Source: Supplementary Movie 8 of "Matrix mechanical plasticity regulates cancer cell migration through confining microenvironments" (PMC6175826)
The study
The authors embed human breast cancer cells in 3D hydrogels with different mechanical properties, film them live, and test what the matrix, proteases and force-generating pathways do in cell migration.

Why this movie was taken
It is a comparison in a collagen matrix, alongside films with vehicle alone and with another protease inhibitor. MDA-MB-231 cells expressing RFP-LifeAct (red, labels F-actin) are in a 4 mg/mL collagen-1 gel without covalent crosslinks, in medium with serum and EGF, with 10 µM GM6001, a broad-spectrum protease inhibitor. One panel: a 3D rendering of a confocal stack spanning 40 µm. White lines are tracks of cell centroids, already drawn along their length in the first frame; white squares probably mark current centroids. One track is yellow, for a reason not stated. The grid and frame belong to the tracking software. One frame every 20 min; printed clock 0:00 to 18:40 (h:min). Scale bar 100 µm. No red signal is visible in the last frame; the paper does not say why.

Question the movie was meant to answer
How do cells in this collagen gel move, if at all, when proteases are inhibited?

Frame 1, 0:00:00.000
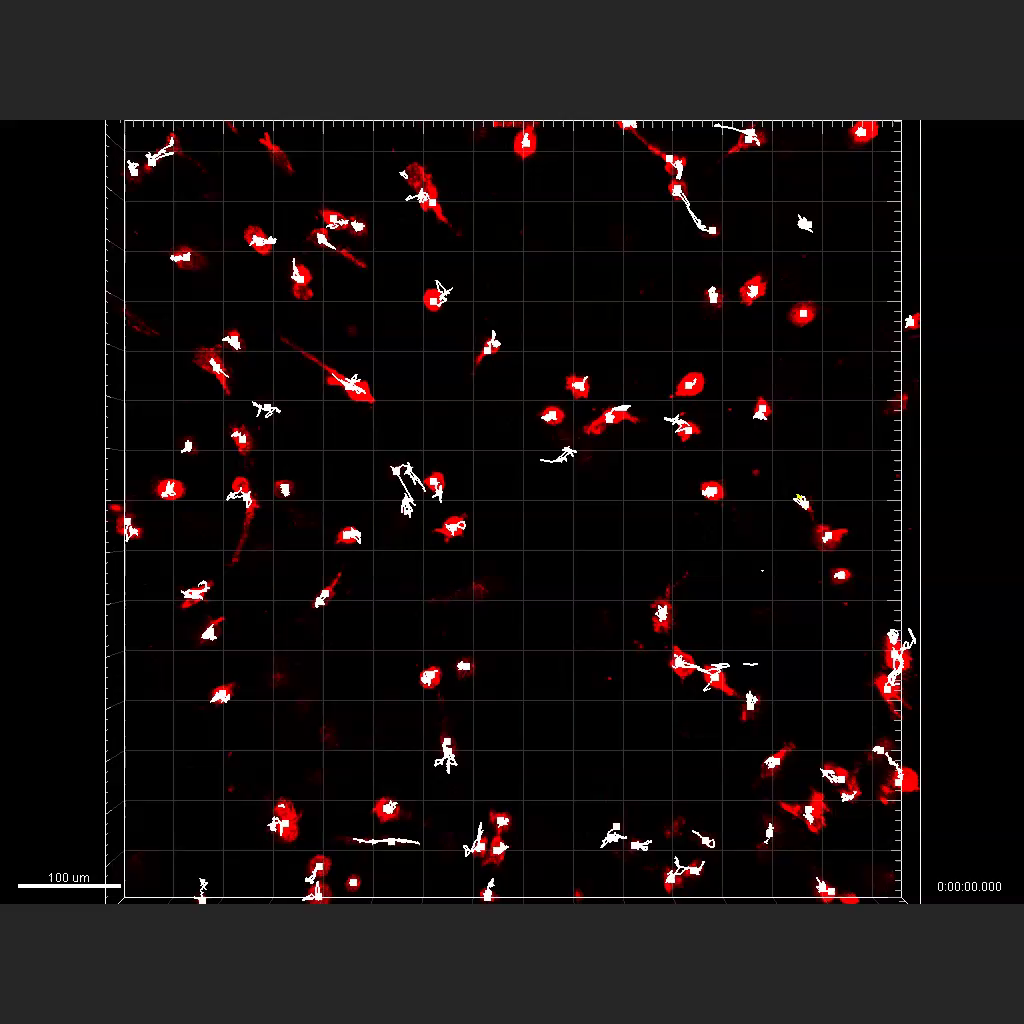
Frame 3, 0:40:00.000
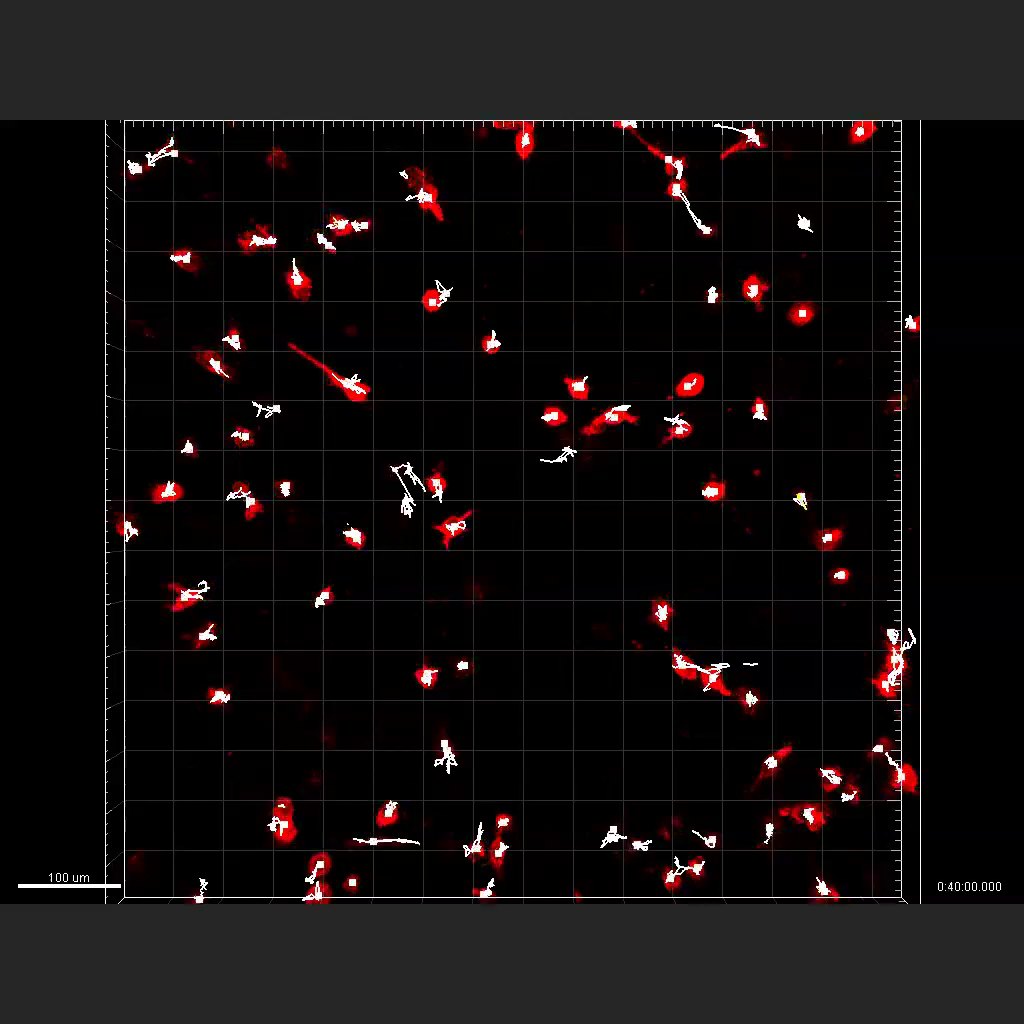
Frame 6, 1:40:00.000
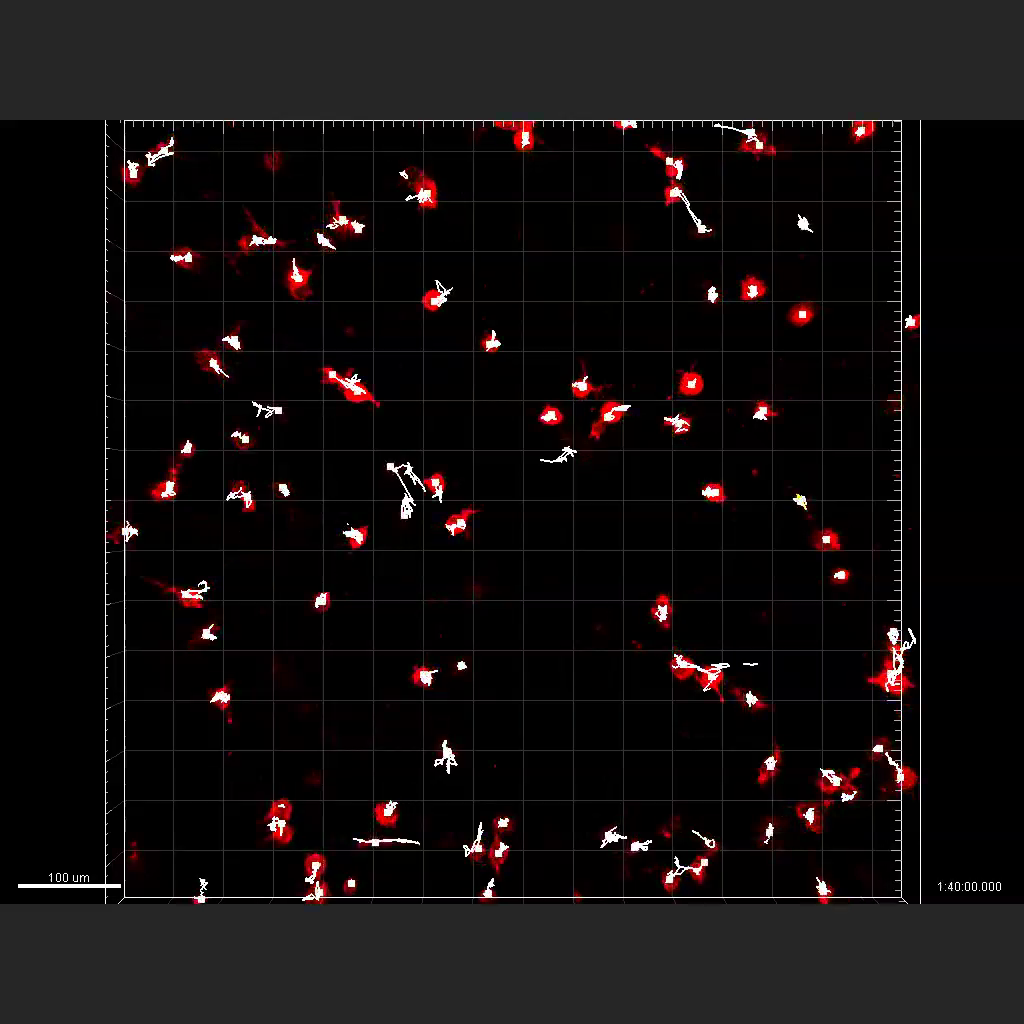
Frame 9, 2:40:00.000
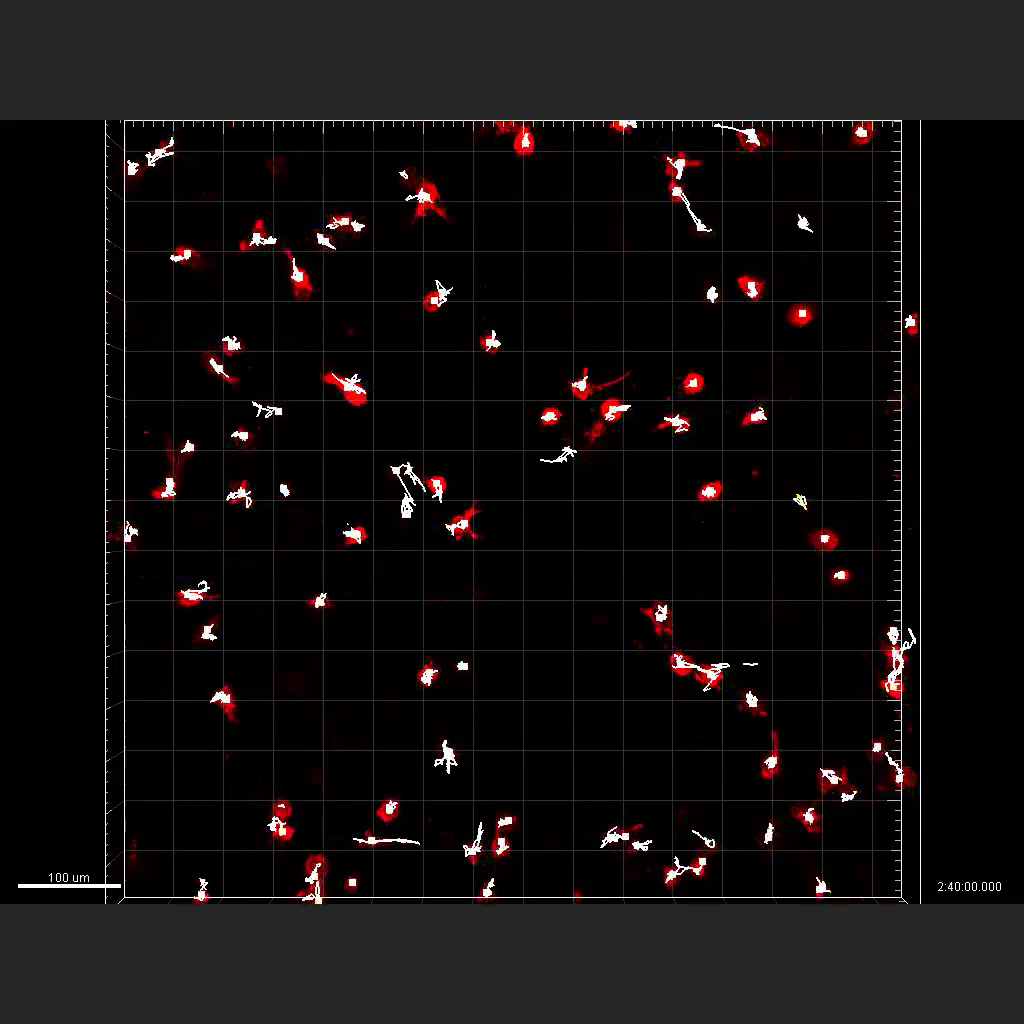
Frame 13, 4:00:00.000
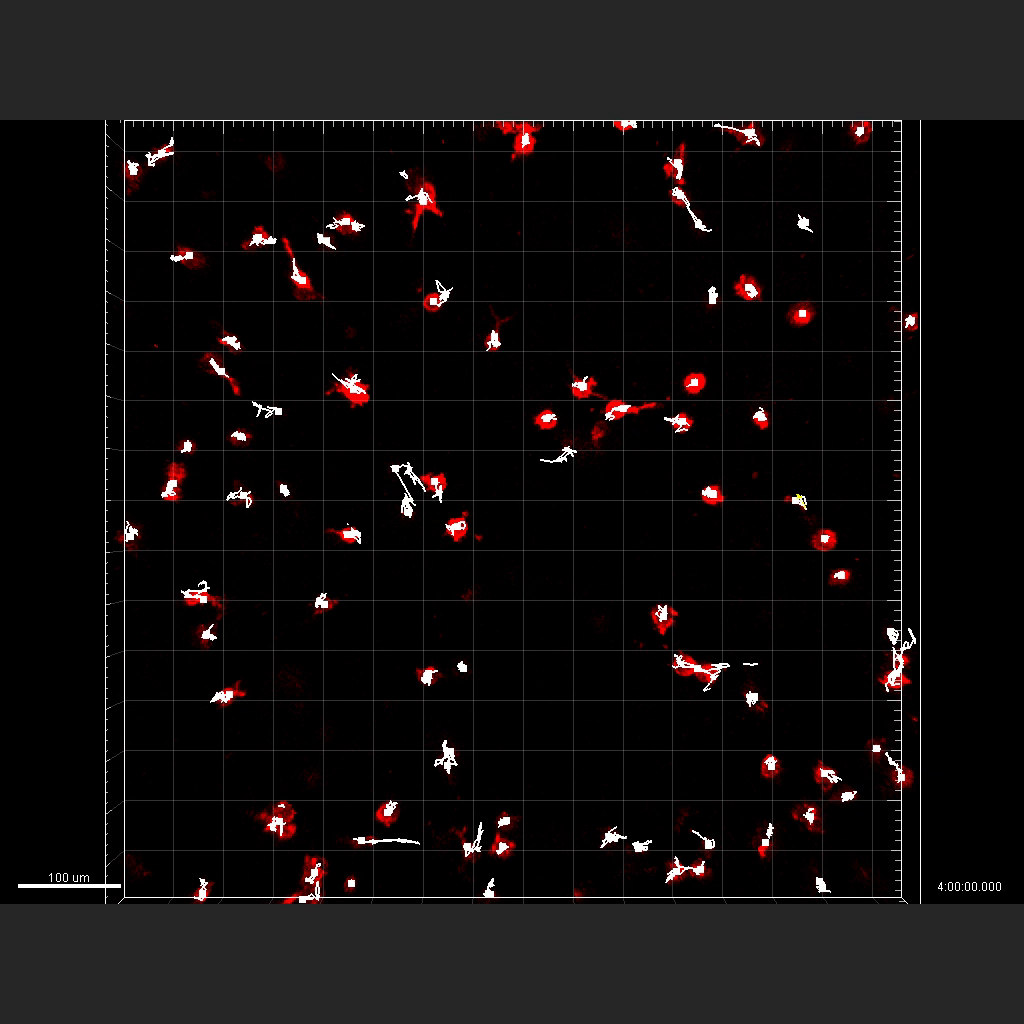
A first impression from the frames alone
A cell loses a long process, then rebuilds one hours later along almost the same line to almost the same tip position. Seen: the process present at 0:00 is drawn in by about 1:40. The cell then tries other directions (about 4:40-8:00). From 9:40 to 11:20 it regrows an arm of about 55 µm with nearly the same orientation and tip region as the first. From about 13:00-14:40 the main arm points out of the opposite end, close to the same axis. Inference: the cell may have left a mechanical memory in the gel, such as aligned or plastically displaced fibres or an open channel, which outlasts the protrusion by about 8 h while metalloproteinases are inhibited. An internal polarity memory or a pre-existing fibre bundle would look the same. The body hardly moves, so the memory guides protrusion rather than transport.

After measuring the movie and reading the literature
A cancer cell regrows an arm where before
One breast cancer cell nearly stationary in collagen pulled in a long arm, pushed shorter arms in other directions, and about eight hours later grew a long arm along nearly the same line; why it did so was not tested.

In one cell of this movie, the first reader's observation is right. What causes it cannot be tested here: the collagen was not imaged, depth is hidden, and the film starts with the arm already out.

The cell sits almost still in collagen with metalloproteinases blocked. It begins with a long arm to the upper left, drawn in from the tip by about 1:40. It becomes compact, then tries shorter arms to the lower left, upper right and right. Checked in every frame, nothing on the old line reaches beyond 20 px in frames 9-28. From about 9:20 an arm regrows, and at 11:00 it reaches about 76 um from the body centre at 145 degrees, as before. Beyond 40 px the two courses lie within about 3 px, with tips about 9 px apart. The field does not drift.

I infer that something outside the cell helped: the second arm starts off the line, bows, and joins the old course further out. It may be a fibre bundle already present or a change made by the first arm. The cell's own axis is a serious rival: the body lies along 131-147 degrees in frames 9-12, and a later arm leaves the opposite end. Against a lasting channel, the arm swings off the line when retracting, and a third arm in the last frames does not follow it beyond 24 px.

Is it common? Of 129 tracked cells in three collagen movies, 10 fully retracted an arm of at least 60 px. Three later grew another that long, and two returned within 15 degrees: this cell and one inside a cluster. Neither the vehicle nor the marimastat movie gave a clean repeat. Pooled return is above chance at some length cut-offs (p from 0.007 to 0.11), uncorrected, and weaker without this cell. That leaves chance open and gives no sign that protease inhibition matters.

The source paper shows protrusion cycles and persisting gel changes in alginate gels. For this collagen experiment it plots migration probability, speed and displacement only. Fraley and colleagues report protrusions staying on the original axis in fibre-aligned collagen; cells also return to their own footprints on flat patterns. What remains new is a single example of one re-used line. Collagen reflection imaging before and after the first arm would decide its cause.

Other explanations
1. Cell polarity or cavity shape, about 30%. For: body axis 131-147 deg in frames 9-12; near-opposite arm in frames 37-45. Against: axis varies 69-158 deg in frames 20-28, nearly round in 26-27 (aspect 1.15-1.16), arms elsewhere in between, distal convergence.
2. Chance, about 15-20%. For: the case was picked from three movies with 129 tracked cells; only 3 cells regrew a >=60 px arm at all. Pooled returns within 20 deg, cell-averaged: 0.173 vs 0.112, p=0.11 (arms >=35 px); 0.272, p=0.019 (>=40); 0.238, p=0.057 (>=45); 0.502, p=0.007 but 5 cells (>=50); 0.444, p=0.066, 3 cells (>=60). Without this cell: p=0.10, 0.024, 0.072, 0.038, 0.33. No correction for five cut-offs. Against: agreement to 1 deg and about 3 px over a >70 px reach.
3. Drift, overlay or repeated-frame artefact, <3%. Against: line empty in frames 9-28; no drift.
4. Arms at different depths overlapping only in projection, about 5%, untestable. The first reader listed this as a refuter and it stays open.

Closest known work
NEAREST OPENED: PMC6175826 (source). Same: repeated extension and retraction, gel change outlasting the protrusion. Differs: alginate-rBM gel; protrusions under 40 um (Fig. 3d); no test of return after arms elsewhere.

PMC4589685 (Fraley 2015; passages opened). Same: 3D collagen, protrusion orientation over 12 h relative to the first long protrusion; at 1 mg/ml most stay on the original axis, linked to fibre alignment; polarization index from 7 cells per condition. Differs: HT-1080; protrusions called isotropic at 2.5 mg/ml; 1, 2, 2.5, 6 mg/ml plotted; its panels not viewed; no retract-and-regrow offset in the passages read.

PMC8257581 (2021; passages opened). Same: cells leave long-lived footprints that guide them back to visited areas. Differs: MDCK on 1D/2D patterned surfaces; whole-cell paths.

PMC8786978 (passages opened): invadopodium model citing the source; nothing found on site memory.

Opening lines only: PMC5635002 (traction irreversibly remodels collagen); PMC13365295 (model, feedback over retraction cycles).

LEFT AS NEW: one example of an abandoned line re-used by an arm in collagen after about 8 h.

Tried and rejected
First population test: p=0.0004 (this movie), 0.019 (marimastat), 0.0012 (DMSO) for returns within 20 deg with arms >=35 px. Rejected: it counted arms hovering at the threshold and edge cells. At >=45 px it gave p=0.0042, 0.40, 0.0014.

With true retraction required and edges dropped, overlay filled: p=0.105, 0.21, 0.43. Overlay unfilled: p=0.011, 0.014, 0.0045. Not relied on: fixed white tracks cut cells at fixed places and can fake recurring arms; filling has the opposite kind of risk, so both are reported.

Counts, three collagen movies, 129 cells: arms >=40 px, 14 cells regrew one after full retraction, 7 returned within 15 deg at least once; >=50 px, 5 cells, 4 returned; >=60 px, 3 cells, 2 returned. Repeated arms per cell make these generous. By eye, the other three returning cells at >=50 px are not clean: (446,511) touches a neighbour, (780,357) is in a chain, (665,457) is in a multi-cell V. The other cells at 40 px were not inspected closely. First crops missed the arm.

